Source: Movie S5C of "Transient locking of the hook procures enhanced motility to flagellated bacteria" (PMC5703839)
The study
The authors film fluorescently labelled flagellar filaments of bacteria swimming in soft agar or in a water-based liquid crystal (disodium cromoglycate, DSCG, about 12 wt%), a medium with one alignment axis. They infer motor rotation direction from the filament's helical shape.

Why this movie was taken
Most of the work uses a single-flagellum Salmonella strain. The S5 movies show E. coli strain HCB1737, which has multiple filaments (typically 4–6), to compare a second species. The flagellin carries a cysteine labelled with a maleimide Alexa Fluor dye (546 or 488; which one is not stated for this movie), shown in green. Epifluorescence, 100x oil objective, 2 ms exposures at 30–40 fps. Single panel; printed clock 0.00 to 5.25 s. No scale is given. A circular arrow symbol is at lower left; its meaning is not explained in the available text.

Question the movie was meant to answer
How do the shape and position of the filaments and the movement of the cell change over time in this multi-flagellated bacterium?

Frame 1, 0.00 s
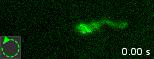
An E. coli cell swims by turning several helical flagellar filaments, each driven through a flexible hook by a rotary motor in the cell envelope. In other work, counterclockwise rotation (viewed from outside the cell) keeps filaments in the left-handed normal form, and they gather into a bundle that pushes the body. When phosphorylated CheY switches a motor to clockwise, torque can convert its filament to right-handed semicoiled or curly forms, and the filament often leaves the bundle. Here the dye sits on flagellin, so shape and position of the filaments can be followed as clues to motor direction, while the cell body is seen mainly indirectly. The movie asks whether several filaments rearrange together, and how the cell's movement changes when they do.

At the start, the filaments are gathered on one side of the cell: a slender, gently wavy tail extends from a bright, broader region that probably contains the body. The long, shallow wave suits a normal-form bundle, although handedness is unresolved. Bright oblique strands cross the broad region, so some filament probably lies over or around the body; filament bases emerging from its sides could look similar. One frame cannot show whether the cell is swimming or which way its motors turn.

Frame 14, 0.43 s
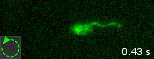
The cell is swimming slowly with its body leading and its filaments trailing: both the body end and the tail tip shift the same way, by about a tenth of the whole length in 0.43 s. In other work, this arrangement is produced by motors turning counterclockwise and filaments pushing from behind, so that is the likely state here. A crowded or viscous medium would explain such slow progress, although drift could contribute.

By 0.13 s the tail has become thinner, and its waves now look more closely spaced than the long bend of the first frame. The filaments have probably drawn into a tighter bundle, but a filament leaving the tail or moving out of focus would also thin it. The crests change position between frames, as expected of a rotating helix sampled too slowly to follow each turn. The oblique strands over the body are no longer distinct, so wrapping remains unproven. No filament is seen reversing sides.

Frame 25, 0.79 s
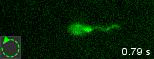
The cell is still in its slow, body-first state: the filaments keep trailing from the same end, with no sign that the bundle has reversed sides. The cell stalls until about 0.56 s, perhaps slipping slightly backward, then creeps forward, gaining only about a twentieth of its total length over the interval. The tail's crests keep changing position, so the bundle is probably still turning, but much of that rotation is yielding little net progress, as expected if the medium resists the body.

The clearest change is around the body. From about 0.66 s, labelled flagellin brightens at the rear, and by 0.79 s it forms a compact patch where the tail begins, while the front becomes more diffuse. The tail, which left from one flank, now lies closer to the body's axis. The body has probably rolled or tilted, bringing filament bases into focus there; filament segments collecting at the bundle's base could look the same. Neither requires a motor to switch, and no filament shows a clear change of helical form.

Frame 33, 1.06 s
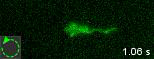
The cell keeps creeping body-first, gaining roughly another twentieth of its length, while labelled flagellin redistributes around the body. A bundle still trails from the same end and its crests keep changing position, so at least some motors are probably still turning counterclockwise and pushing.

Around the body, the compact patch at the bundle's base loosens into a longer, dimmer streak, while the leading part widens into a flare. From about 0.96 s a small projection stands out from one flank near the front, and it persists to 1.06 s. The body tilting, with its front moving out of focus, could explain the broad wedge, but the persistent projection suggests that a filament base or loop now lies beside the front. One filament may be loosening from the others, perhaps after its motor slowed or switched. No helical form is resolved there, so neither a switch nor wrapping around the body is established.

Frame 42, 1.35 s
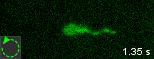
The cell remains in its slow, body-first state, gaining only about 3% of its total length in 0.29 s. The bundle still trails from the same end, and its bends swap sides repeatedly without a lasting change in wavelength. Its motors are therefore probably still turning counterclockwise with the filaments in normal form, while the medium absorbs most of their effort.

The small projection beside the front is clear until 1.12 s, then fades into the flank, and by 1.35 s the front is blunt and rounded. This weakens my suggestion that one filament was loosening. The compact patch at the bundle's base also returns briefly at 1.12 s, so its earlier loosening was a fluctuation rather than a lasting redistribution. Both changes fit a body that rolls against its bundle, as torque balance requires in a swimming cell, carrying filament bases in and out of focus. A filament briefly leaving and rejoining its neighbours remains possible, but no switch of helical form is visible.

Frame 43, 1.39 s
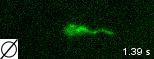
The motors are probably beginning to switch direction, and the cell's forward creep halts in this 0.04 s step. The authors' symbol changes here from the dashed arrow to a crossed-out circle. In their companion movies the dashed arrow accompanies long-waved, normal-looking filaments, so it most likely marks the counterclockwise rotation I inferred from the tail. The crossed-out circle there spans intervals when filaments are visibly rearranging, so it probably means that no direction is assigned, rather than that rotation has stopped. Both are their interpretation, not independent evidence.

The filaments fit an early switch without proving it. The front gains no ground while the tail tip draws in toward the body. The tail's bends become shallower, and labelled flagellin sharpens into thin strands, especially at the bundle's base. Motors slowing as they reverse would blur the filaments less and remove the thrust that kept the bundle extended, but a small focus shift or another rotation phase could look similar. The bundle still trails from the same end, and no new helical form is resolved.

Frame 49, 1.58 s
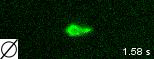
The filaments are collapsing toward the body, the largest rearrangement so far. The trailing bundle barely shortens until 1.45 s, then draws in rapidly, leaving only a short, bright cone by 1.58 s. The cell's labelled length falls by about two-fifths while its front slips back only slightly, so the filaments, rather than the body, make most of the change.

As the tail disappears, labelled flagellin brightens around the body and the cone, as expected if filaments gather there. Several motors have probably switched to clockwise, with torque converting filaments from the normal form to the more compact semicoiled or curly forms. In other work, this conversion spreads from base to tip, which could reel in the tail, and reversals of swarming E. coli accompany a normal-to-curly change (PMC7326100). In a companion movie of another E. coli cell, a tail draws into the body region in a similar way when its motors are marked as switching to clockwise. The bright rim around the body could be early wrapping, but individual coils are unresolved. Tilting toward the viewing axis could also shorten the tail.

A pause alone would not readily collapse the bundle, so the crossed-out circle most likely covers a switch in progress.

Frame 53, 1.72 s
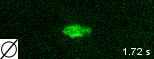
The rapid collapse has ended, and labelled flagellin is now spreading along the body instead of trailing behind it. The remaining cone shortens only slightly until 1.65 s, then dims and broadens, with no tail re-forming. From 1.65 s the opposite end, which used to lead, extends outward by roughly a tenth of the labelled length.

Brightness persists along the body's flanks around a dimmer core, and by 1.72 s a streak lies along one side. Filaments converted to a compact form by clockwise motors are probably lying around the body, some reaching toward the former front. This modestly strengthens the wrapping idea and makes a simple pause less likely, but no helical turns are resolved.

The outward extension could instead be the body moving or levelling after a tilt, and the fading cone could be leaving focus. With both ends spreading slightly at the finish, the cell shows no clear net travel, so neither renewed swimming nor a reversal is established.

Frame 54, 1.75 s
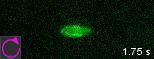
The motors are probably now turning clockwise, with their filaments gathered closely around the body. The authors' symbol changes in this 0.03 s step from the crossed-out circle to a solid arrow, whose head lies on the opposite side from that of the opening dashed arrow. In their companion movies the solid arrow accompanies filaments with a tight wave or compact shape, and the dashed arrow long-waved filaments, so the pair most likely stands for clockwise and counterclockwise. It is their interpretation, but it agrees with the collapse just seen.

Labelled flagellin forms a smoother rim along both flanks and around the former front, with fine strands inside it. That end reaches outward slightly, by roughly a twentieth of the labelled length, while the short cone at the old bundle end stays in place, so the cell has spread rather than travelled. Clockwise-driven filaments wrapping the body toward the former front would produce this pattern. A body levelling into focus could too, and no helical turns are resolved. Sustained movement toward the old bundle end would support reversed swimming.

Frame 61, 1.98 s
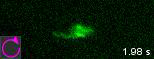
The filaments are now extending past the former front, so the cell is building a tail at the end opposite its original bundle. Around the former front, the rim of labelled flagellin becomes an open loop around a dim core by 1.82 s. One flank then loses signal while the other keeps a strand, which lengthens into a thin, curved tail by 1.91 s and then holds its length. This makes simple levelling of the body a poor explanation for the earlier spreading, and supports filaments having passed alongside or around the body.

The bright body region shifts by about a tenth of the labelled length toward the old bundle end, leaving the new tail behind it. Reversed swimming has probably begun, although that end's outer edge advances only about half as far, so part of the shift is redistributed label. The authors' arrow stays solid, so clockwise-driven semicoiled or curly filaments are more likely here than an already re-formed normal bundle. Handedness is unresolved, and flagellin still bright around the body suggests some filaments remain there. In other work, E. coli bundles can also roll to the opposite end without any motor switch or change of form (PMC7326100), so the passage alone does not prove conversion.

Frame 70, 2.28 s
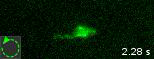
The cell keeps its filaments trailing from the former front and inches toward the old bundle end, while flagellin stays concentrated around the body. The body and the leading tip gain about 5% of the labelled length, most of it by 2.08 s, so reversed movement continues but is intermittent.

Bright patches sit on opposite flanks of the body, and at 2.24 s an oblique band briefly joins them before the signal becomes compact again. Filaments crossing over the body in coils would look like this, modestly supporting wrapping, although a rolling body showing its filament bases could too. The tail dims and shifts without a lasting change of form.

By 2.28 s the authors' symbol has returned to the dashed arrow of the opening, so they judge that the motors have switched back to counterclockwise. The filaments need not return to the old bundle end for this to be true. In a companion movie of a single-filament cell, a brief solid-arrow interval is followed by the dashed arrow with travel reversed, the filament again long-waved and extended. If the same happens here, the tail should lengthen where it is and push the body the other way.

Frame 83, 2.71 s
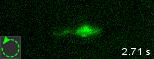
The cell is swimming toward the old bundle end, pushed by filaments that now trail from its former front. Soon after the symbol change the tail lengthens: by 2.38 s it reaches about 15% farther behind the body than before, and it first shows an evident bend at 2.35 s. Filaments relaxing from a compact, clockwise-driven form toward the longer normal form would do this, so the tail gives modest independent support for a switch back to counterclockwise, made without the bundle changing ends.

The cell then moves. The body gains 7-8% of the labelled length by 2.71 s, and the leading tip over a tenth, mostly after 2.41 s. The tail tip first reaches backward, then follows, so it ends close to where it began. The body's pace is comparable with the opening body-first swimming, so the reversed state is as effective as the original one.

Patches of flagellin shift between the flanks and middle of the body, and the tail's bends keep changing position. Filaments turning around the body, or a body rolling against its filaments, would both do this. No helical turns are resolved, so how much filament still lies around the body is unknown.

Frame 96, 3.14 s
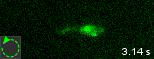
The cell now moves as a unit toward the old bundle end, with its bundle trailing from the former front. The body advances fairly steadily by about 8% of the labelled length, the leading tip somewhat less and mainly late, and the trailing tip somewhat more. Because the trailing tip follows this time, the gain is net travel rather than stretching. The pace since 2.28 s matches that of the opening body-first run, so this is a genuine reversed run, with motors probably turning counterclockwise and filaments pushing from behind; drift alone would have to reverse its direction to explain both.

Flagellin around the body also rearranges. A knob stands out from one flank at 2.77 s and subsides. From 2.90 s an oblique band crosses the body, reaching that flank nearer the leading end, and it persists with varying sharpness to 3.14 s. Its flank end moves forward more than the body does, as expected if a coil of filament turns around the surface; a rolling body carrying filament bases could do the same. Undersampling prevents reading rotation direction from this shift. The tail keeps its increased reach, as expected if no further switch has occurred.

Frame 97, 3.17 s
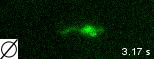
The cell has not visibly rearranged in this 0.03 s step, but its motors may be entering a second transition. The authors' symbol returns to the crossed-out circle, which at 1.39 s came just before the long bundle collapsed. It is again their interpretation, and if it has the same meaning, the counterclockwise run marked since 2.28 s is ending.

The filaments give little independent sign of this yet. Flagellin stays concentrated around the body, the oblique band still reaches the same flank, and neither end of the cell clearly advances. The trailing tail joins the body more continuously, which fits slower filaments blurring less, but is no larger than earlier flicker from rotation or focus.

If the motors are again switching from counterclockwise to clockwise, the tail at the former front should collapse toward the body as the first bundle did, and filaments should then emerge at the opposite end. None of this has begun.

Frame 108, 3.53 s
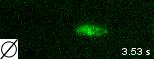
The reversed bundle is collapsing: the filaments withdraw from the former front, then begin to reach out at the old bundle end. The tail nearly holds its length at 3.23 s, then draws in and disappears into the body's outline by 3.40 s, cutting the labelled length by about a third, a little more slowly than the first collapse. Only afterwards, from about 3.47 s, does labelled flagellin extend at the old bundle end, forming a short, dim taper by 3.53 s. The body hardly moves, so this is filament rearrangement rather than swimming.

This repeats the first reversal in mirror image: an extended tail is reeled in, label gathers along the body, and filament emerges at the other end. The same cause is the simplest explanation, with counterclockwise motors switching to clockwise and torque converting filaments to a more compact form that slips along the body. Tilt or focus loss could hide a tail, but would less readily explain its staged retraction followed by outgrowth opposite. Flagellin remains concentrated around the body, and no helical form is resolved, so conversion itself is inferred.

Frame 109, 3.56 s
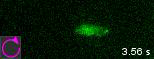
The motors are now probably turning clockwise, though the filaments have barely moved in this 0.03 s step. The authors' symbol changes from the crossed-out circle to the solid arrow, exactly as it did at 1.75 s after the first collapse, so both rearrangements are assigned the same rotation sense. It remains their interpretation, but the repeated sequence of collapse and outgrowth supports it.

The short taper of flagellin at the old bundle end persists, lengthening little if at all. Its tip sharpens into a small bright point, which could be a filament end or bend coming into focus and is no larger than earlier flicker. No tail returns at the former front, and the body holds its place, so no thrust is evident yet.

Most flagellin remains around the body. If clockwise-driven filaments are emerging along it, the taper should grow into a compact tail, without the long wave of the opening bundle until the motors switch again.

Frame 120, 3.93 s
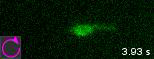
The filaments are growing out as a trailing tail at the old bundle end, and the cell resumes body-first movement. From 3.56 to 3.80 s the short taper lengthens into a thin, gently bent tail, raising the labelled length by about a third, while the bright body region already shifts toward the former front. Growth then stops, and the body and both ends move together the same way, by roughly a twentieth of the labelled length.

The tail's form during growth is informative. At 3.63 s its end is looped, and by 3.70 s it is a bright knob joined to the body by a faint strand; by 3.76 s the knob has shrunk to a bright tip as the tail straightens. A still-coiled distal segment being drawn out last would look like this, although a filament bend seen end-on could too.

The authors' arrow stays solid throughout, so this tail probably forms under clockwise rotation. Its dim, low and poorly defined wave fits a compact right-handed form better than the long wave of the opening bundle. In a companion movie, another E. coli cell marked with the solid arrow also swims body-first with a tightly waved tail behind it. The body remains bright, so some filaments may still lie around it.

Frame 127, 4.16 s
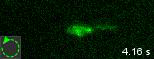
The cell keeps creeping body-first, with a thin bundle still trailing from the old bundle end. The front and the body advance by about 6% of the labelled length. The tail tip hardly moves, so the label has partly stretched. Filaments still extending rearward could do this, as could a body levelling into focus. The tail stays straight and low in amplitude while the solid arrow lasts, as expected of clockwise-driven compact filaments blurred by rotation, and the bulk of the flagellin signal stays at the body. At 4.16 s a bright spot appears at the tail's base, too briefly to show a filament change.

The authors' symbol now switches directly to the dashed arrow, with no crossed-out circle before it, as at 2.28 s. In both cases the filaments stay at the end they already occupied, so a clockwise-to-counterclockwise switch seems to need no passage along the body, unlike the two switches into clockwise. Motor direction and filament position are thus separate: the dashed arrow has now marked bundles trailing from either end. If the switch is real, this tail should regain reach and a longer wave.

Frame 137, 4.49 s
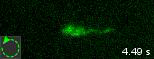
The trailing bundle is regaining its longer form, and the cell keeps swimming body-first. The front and body advance by about a tenth of the labelled length and the tail tip by less, so the tail now reaches roughly a tenth farther behind the body than under the solid arrow. From about 4.32 s it also bends visibly instead of lying nearly straight, and by 4.49 s it shows a shallow wave. Filaments relaxing from a compact, clockwise-driven form to the longer normal form would do both, so the tail supports the switch to counterclockwise that the dashed arrow marked at 4.16 s. Rotation phase or focus could reveal one bend, but less easily the added reach, which also followed the same symbol change at 2.28 s.

The bright spot at the tail's base fades by 4.39 s, and the tail then joins the body more continuously, perhaps as more filament enters the bundle from the rear of the body. A flank patch travels with the body, so some flagellin still lies there, as filament bases or a residual coil. With both ends moving toward the former front, this is net travel, although drift could contribute.

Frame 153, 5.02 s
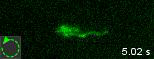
The cell has settled into steady body-first swimming, with its bundle pushing from the old bundle end. The front and the tail tip advance together by about a tenth of the labelled length over 0.53 s, and the overall length hardly changes. This is net travel without the earlier stretching, and its evenness along the cell's axis makes unaided drift less likely, though not excluded.

The bundle now keeps a shallow wave whose crests change position, as expected of a turning helix sampled too slowly. This fits normal-form filaments driven counterclockwise better than the nearly straight tail at 4.16 s did, although handedness remains unresolved. The tail increasingly leaves from one flank, and by 5.02 s its base is bright while the rear of the body looks dimmer. Filaments joining the bundle from that flank could do this, but so could body roll; a similar spot at 4.16 s faded. Flagellin near the front persists, so complete unwrapping is not shown.

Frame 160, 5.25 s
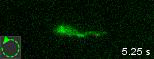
The cell ends the movie still swimming slowly body-first, with its bundle pushing from behind. The front, body and tail tip all advance by roughly 3–4% of the labelled length over 0.23 s, close to the preceding pace. The tail's crests and troughs keep trading places without a lasting change of form, so normal-form filaments turning counterclockwise remain the likeliest drive.

The bright tail base I noted at 5.02 s is gone by 5.05 s and recurs at 5.15 and 5.25 s, so it probably reflects rotation or body-roll phase rather than filaments newly joining the bundle. The body signal tapers more smoothly into the tail, but flagellin near the front persists.

The cell has thus returned to its starting arrangement after its filaments moved to the opposite end and back. No substantial tail stayed behind during that excursion, suggesting that most visible filaments rearranged together, probably through motor switching. Wrapping around the body remains likely but unproven, because individual filaments and handedness were never resolved.

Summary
E. coli swims by turning several helical flagellar filaments; counterclockwise motors usually gather them into a bundle that pushes the body. The cell first crept body-first with a long trailing bundle (0.00–1.35 s). The bundle then collapsed, mainly from 1.45 to 1.58 s, and flagellin spread along the body. By 1.91 s a shorter tail projected from the former front, and the cell swam toward the old bundle end until about 3.14 s, at a pace close to that of the first run. That tail withdrew by 3.40 s, a new one grew at the original end by 3.80 s, and the cell resumed swimming in its first direction until 5.25 s.

The two reversals follow the same sequence of authors' symbols: dashed arrow, crossed-out circle, solid arrow, dashed arrow. In their companion movies the dashed arrow accompanies long-waved filaments, the solid arrow tightly waved or compact ones, and the crossed-out circle filaments in rearrangement. The likeliest reading is therefore counterclockwise, a switch in progress, clockwise (1.75–2.24 and 3.56–4.13 s), then counterclockwise again.

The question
The movie answers most of this. The filaments trail from one end (0.00 s), gather near the body, trail from the opposite end (1.91–3.14 s), gather again (3.43 s) and return (3.80–5.25 s). The body does not visibly swing around; it changes direction by moving its filaments from one end to the other. Each change of ends begins when a counterclockwise run ends. The later switch back to counterclockwise, at 2.28 and 4.16 s, leaves the filaments in place, and the tail then reaches about 15% and 10% farther, as expected if filaments return to the longer normal form. Motor direction still rests on the symbols plus this change in shape, because handedness is unresolved. Wrapping around the body is likely but unproven, and individual filaments cannot be counted.

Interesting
1. The filaments change ends twice, leaving no substantial tail behind. Motors may switch nearly together, or bundled filaments may carry one another along. I am fairly sure of the collective move, not its cause: in other work, E. coli bundles can roll to the opposite end without any motor switch (PMC7326100). Labelling filaments in two colours and comparing this strain with one that cannot switch would test this.

2. The tail at the former front is shorter than the original, by about an eighth of the labelled length even under the dashed arrow, and flagellin stays bright around the body. Part of each filament may be used up in passing along the body from bases nearer the other end. Confidence is moderate, because tilt or focus could contribute. Labelling the body and hooks separately with three-dimensional imaging would test it.

3. During outgrowth under the solid arrow the tail's end is looped at 3.63 s and a knob at 3.70 s, shrinking to a bright tip by 3.76 s. A coiled distal segment may be drawn out last as the filaments slide off the body. Confidence is low; faster imaging of single-filament cells, with motor direction measured independently, could show the order in which the filament changes form.

